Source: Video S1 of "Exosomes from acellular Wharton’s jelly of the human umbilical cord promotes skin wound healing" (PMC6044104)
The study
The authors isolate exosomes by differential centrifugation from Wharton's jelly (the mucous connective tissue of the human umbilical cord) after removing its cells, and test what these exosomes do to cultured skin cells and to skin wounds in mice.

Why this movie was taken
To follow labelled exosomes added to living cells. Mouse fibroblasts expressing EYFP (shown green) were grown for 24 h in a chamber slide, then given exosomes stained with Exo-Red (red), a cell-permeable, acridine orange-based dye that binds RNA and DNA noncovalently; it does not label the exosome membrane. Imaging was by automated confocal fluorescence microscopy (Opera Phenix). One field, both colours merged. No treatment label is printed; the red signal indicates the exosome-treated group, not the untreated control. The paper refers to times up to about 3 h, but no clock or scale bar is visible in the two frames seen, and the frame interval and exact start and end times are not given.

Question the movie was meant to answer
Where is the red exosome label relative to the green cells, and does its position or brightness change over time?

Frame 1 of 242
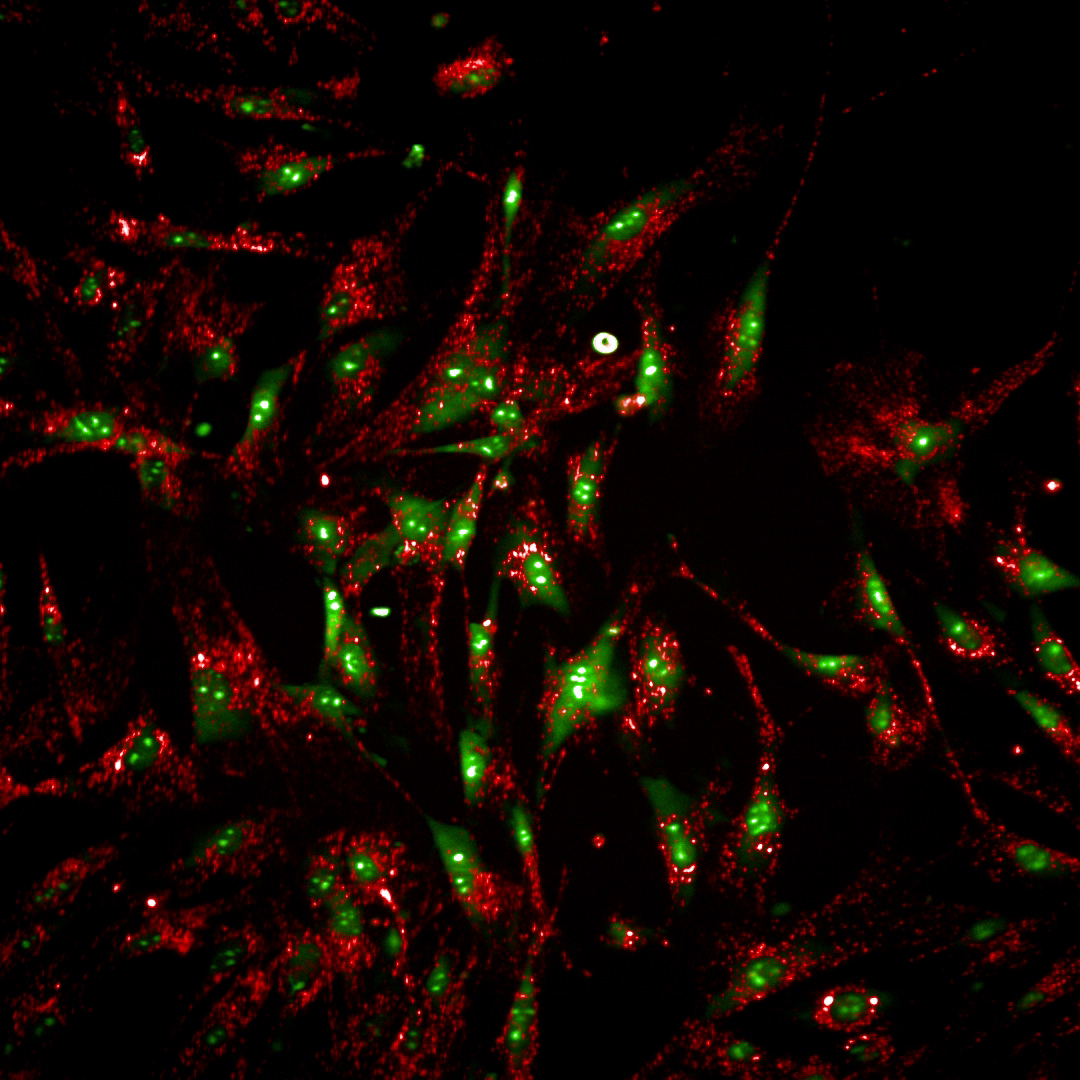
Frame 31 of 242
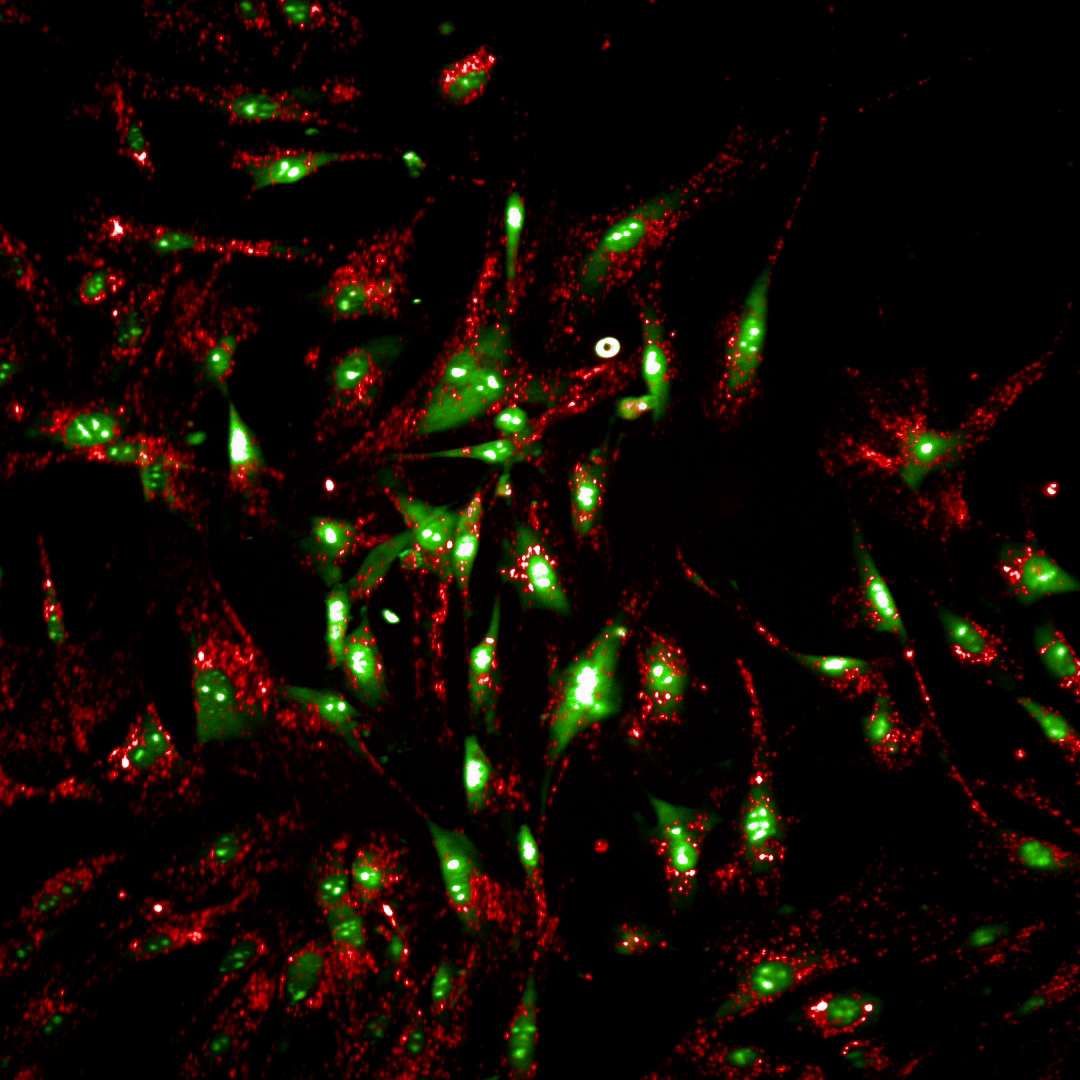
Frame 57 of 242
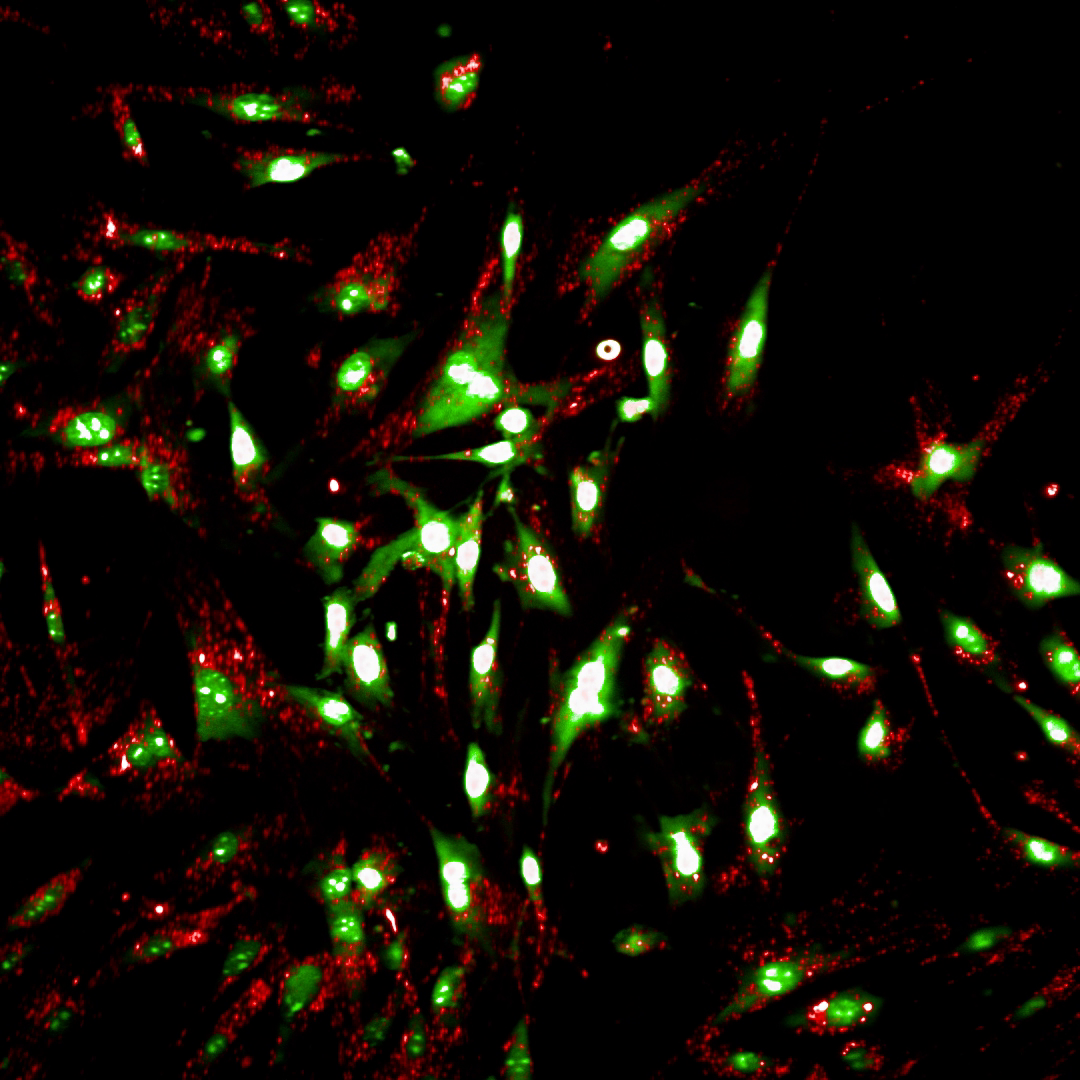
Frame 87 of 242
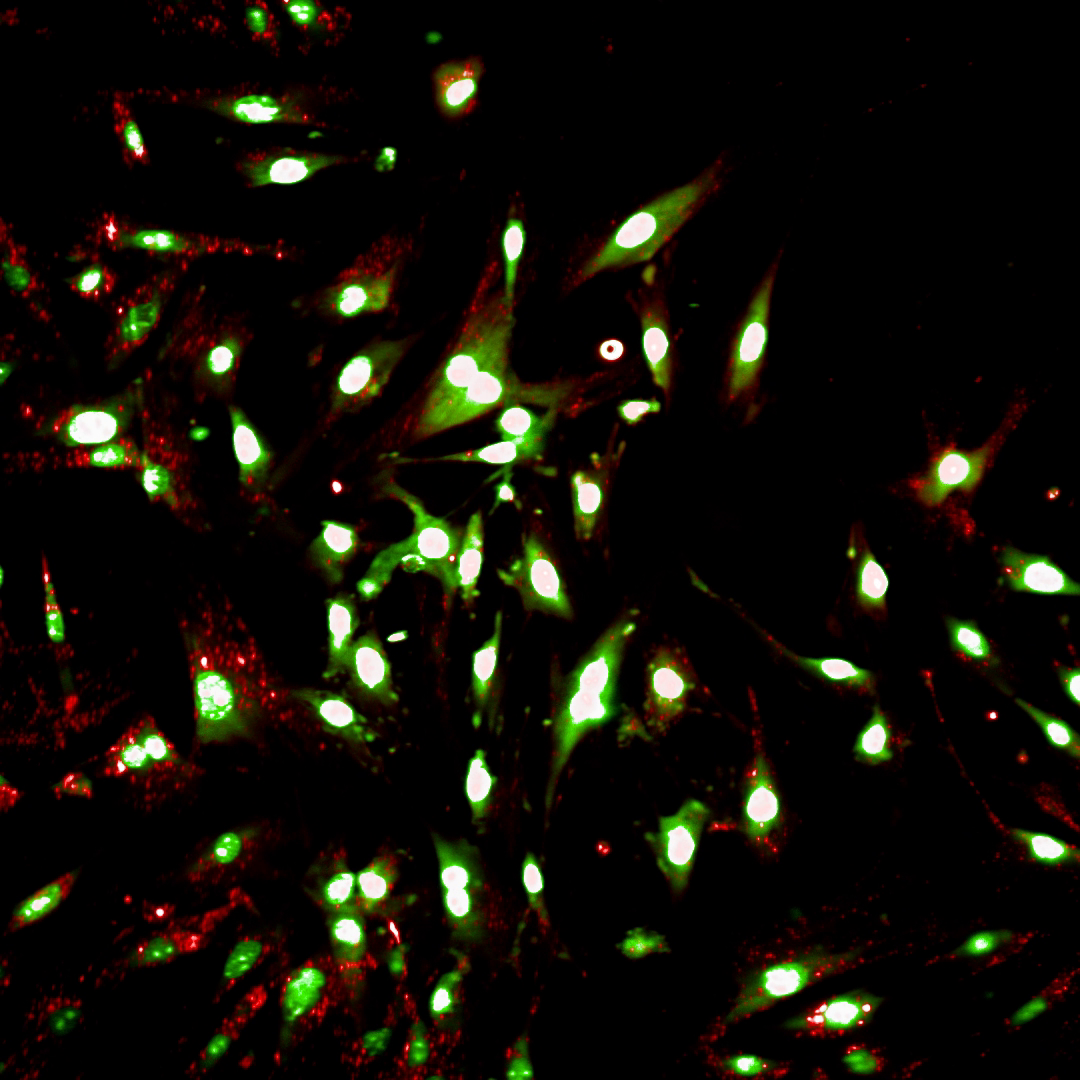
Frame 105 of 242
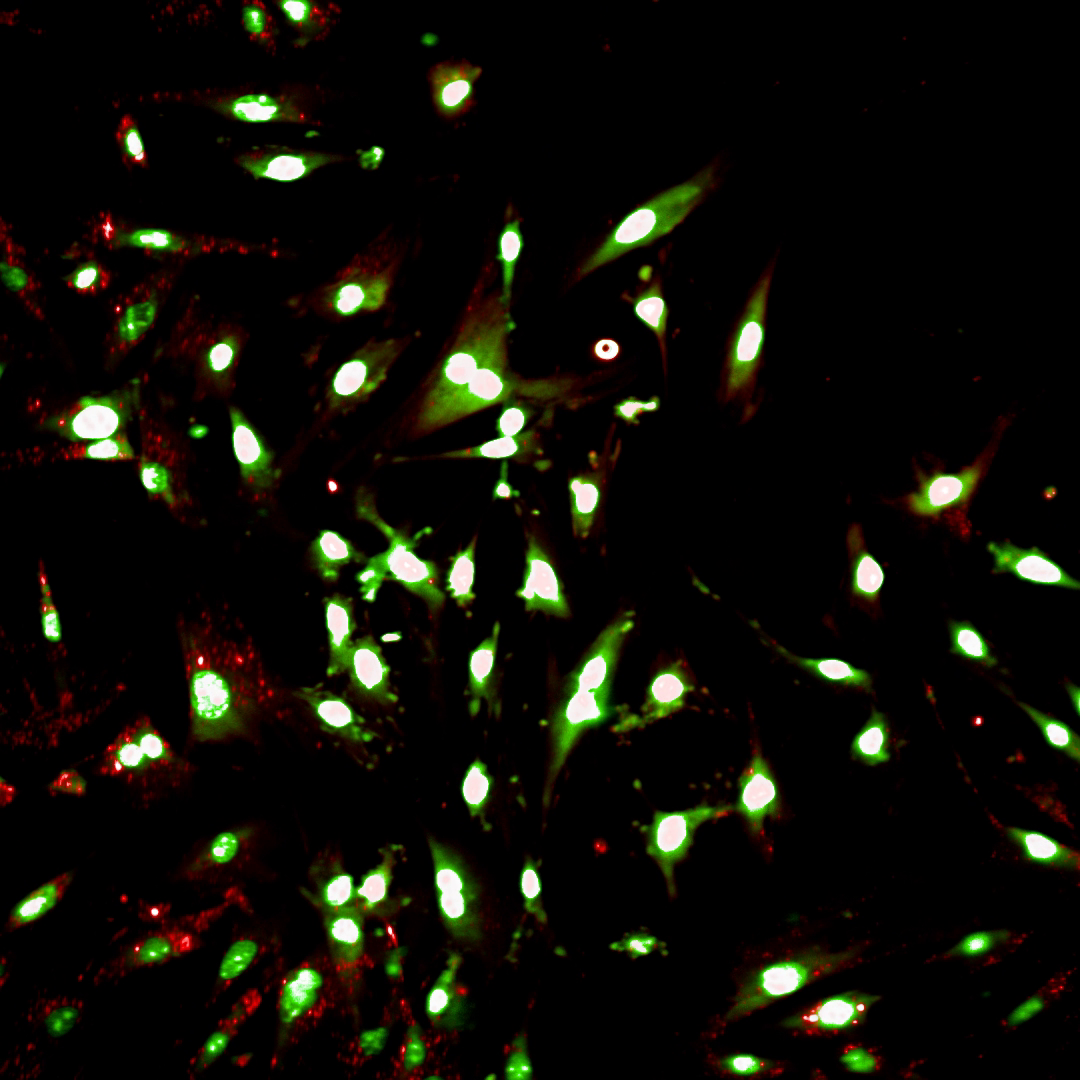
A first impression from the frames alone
A cell-free Exo-Red spot outlasts intracellular puncta nearby and does not turn green. Seen: this isolated cluster stays recognisably red until about frames 138-145 while it slowly dims. Puncta in the fibroblast just beside it are mostly gone by about frames 57-69, and those around the rosette-like cell above by about frame 90. The spot gains no visible EYFP-channel signal. It acts as an accidental local bleaching reference. Inference: if dye state and brightness are comparable, bleaching alone is too slow to explain the intracellular loss, so something in the living cell (loss of vesicle acidity, leakage, dilution) speeds it up.

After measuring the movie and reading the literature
Long-lasting red body is not a bleaching standard
One red-stained body lying between cells kept its colour longer than nearly all comparable red dots in cells around it, but it first brightened and then abruptly vanished, so it cannot be used as a ruler for simple dye fading.

The cause of the fading cannot be tested from this movie: there is no light-dose series, dye-only well, pH marker, raw data or second field.

The first reader saw a small red cluster between fibroblasts that stayed red after dots in neighbouring cells had gone. That is real. It lost half its frame-31 brightness at frame 130; none of 38 brightness-matched dots nearby took as long (median about 65), though 3 to 7 of 38 were still detectable as late as the cluster. Tracking losses exaggerate the gap, but simple counts agree: dots above 100 fell from 79 at frame 25 to 8 at frame 85. Size does not explain it: only 1 of 47 size-matched clusters in cells held as large a fraction at frame 61, and 4 of 47 at frame 85. The adjacent fibroblast lost its dots later than reported, around frames 80-90.

The same direction holds for all five isolated red bodies in this field, although two have few neighbours to compare. So the first reader's suspicion that red is lost faster in cells is reasonable.

Using this cluster as the bleaching standard is not. A standard must only decline. This one brightened by about 40% to frames 60-80, then dimmed, then lost nearly all remaining signal within four frames (6899 to 319, frames 144-148) while a dimmer dot beside it was unchanged. The five bodies halve anywhere from frame 88 to 139, so they give no common rate. It is 13-14 pixels wide with lobes in a halo, about 7 micrometres by the figure's bar: too large for one exosome.

The best reading, at about even odds, is a cell fragment or dyed debris holding acridine-orange dye in acidic compartments that later leak. One of five bodies changes from red lobes to a green globule, as leaking dye would. Against this, the focal body never turns lastingly green, and only one of five collapses abruptly. Acidity, rupture and the role of light are inferred.

The behaviour of the cells is ordinary for this dye: blue light makes acridine-orange-loaded lysosomes leak, shifting red to green and killing cells (PMC10459729; PMC5658329). Cells here turn green-white and bleb. The paper reads red loss as internalisation and neither mentions nor plots single extracellular spots. It has an untreated-cell control; I found no dye-only or light-dose control.

Result: a real but minor observation, a misassigned standard, and a known kind of dye behaviour.

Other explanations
(1) Exosome/dye aggregate on glass, fading by bleaching only (first reader's reference): about 20%. For: isolated, mostly red, and 5 of 5 isolated bodies outlast most matched neighbours, as the first reader predicts. Against, for the focal body: a 1.4x rise and a 4-frame collapse are not bleaching; the five half-losses range f88-f139, so there is no common rate. D and E decline smoothly and could still be bleaching.
(2) Size, dye load and display clipping make it look durable: about 20%. For: core clipped (29 px at f69); peak matching cannot undo clipping. Against, and new: size-matched clusters also fade earlier (1 of 47 and 4 of 47 retain as much at f61 and f85), and the small, little-clipped body D outlasts 16-17 of 19 neighbours.
(3) Focus change or detachment: about 10%. For: lifting out of focus could give the final collapse; B rises slightly (1.05x). Against: D and E fall to about 0.75x during the rise; position fixed and the nearby dot flat during the collapse.
(4) Codec or repeated frames: rejected; only frame 242 duplicates 241, and dimmer neighbours persist at f148.

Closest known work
PMC10459729 (opened): nearest. Fibroblasts loaded with AO; blue light permeabilises lysosomes, red falls and green rises within 40-120 s; photobleaching is noted too. Same dye chemistry and change in cells. Different: direct AO loading, faster, no extracellular bodies.
PMC5658329 (opened): AO plus blue light in bladder cancer cells; red vesicles lost, green gained, cell death. Different: cells, no extracellular spots.
PMC6010124 (opened): AO-loaded exosomes deliver AO to melanoma cells; no spot-by-spot fading.
PMC8616321 and PMC5699187 (abstract only): AO as lysosomal photosensitiser; confounders of lipophilic dyes in vesicle uptake.
Left as new: only that five isolated red bodies in one Exo-Red field fade later than most matched puncta in cells.

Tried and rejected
First puncta count was contaminated by saturated nuclei (false floor above 400); repeated with nuclei masked. My first draft said C, D and E outlast neighbours only weakly; the local matched test contradicts that and I corrected it. A common bleaching constant from the five bodies was not obtainable. C's R+B peaks at f140-175 are white spill-over from green and were not used as red. Size-matched aperture data after about f100 are contaminated by cell bodies. R+B is only an approximate extension of clipped red. Tracks lose moving puncta, which shortens cell lifetimes and favours the 'outlasts' claim; loosening the link raised the late survivors from 3 to 7 of 38.

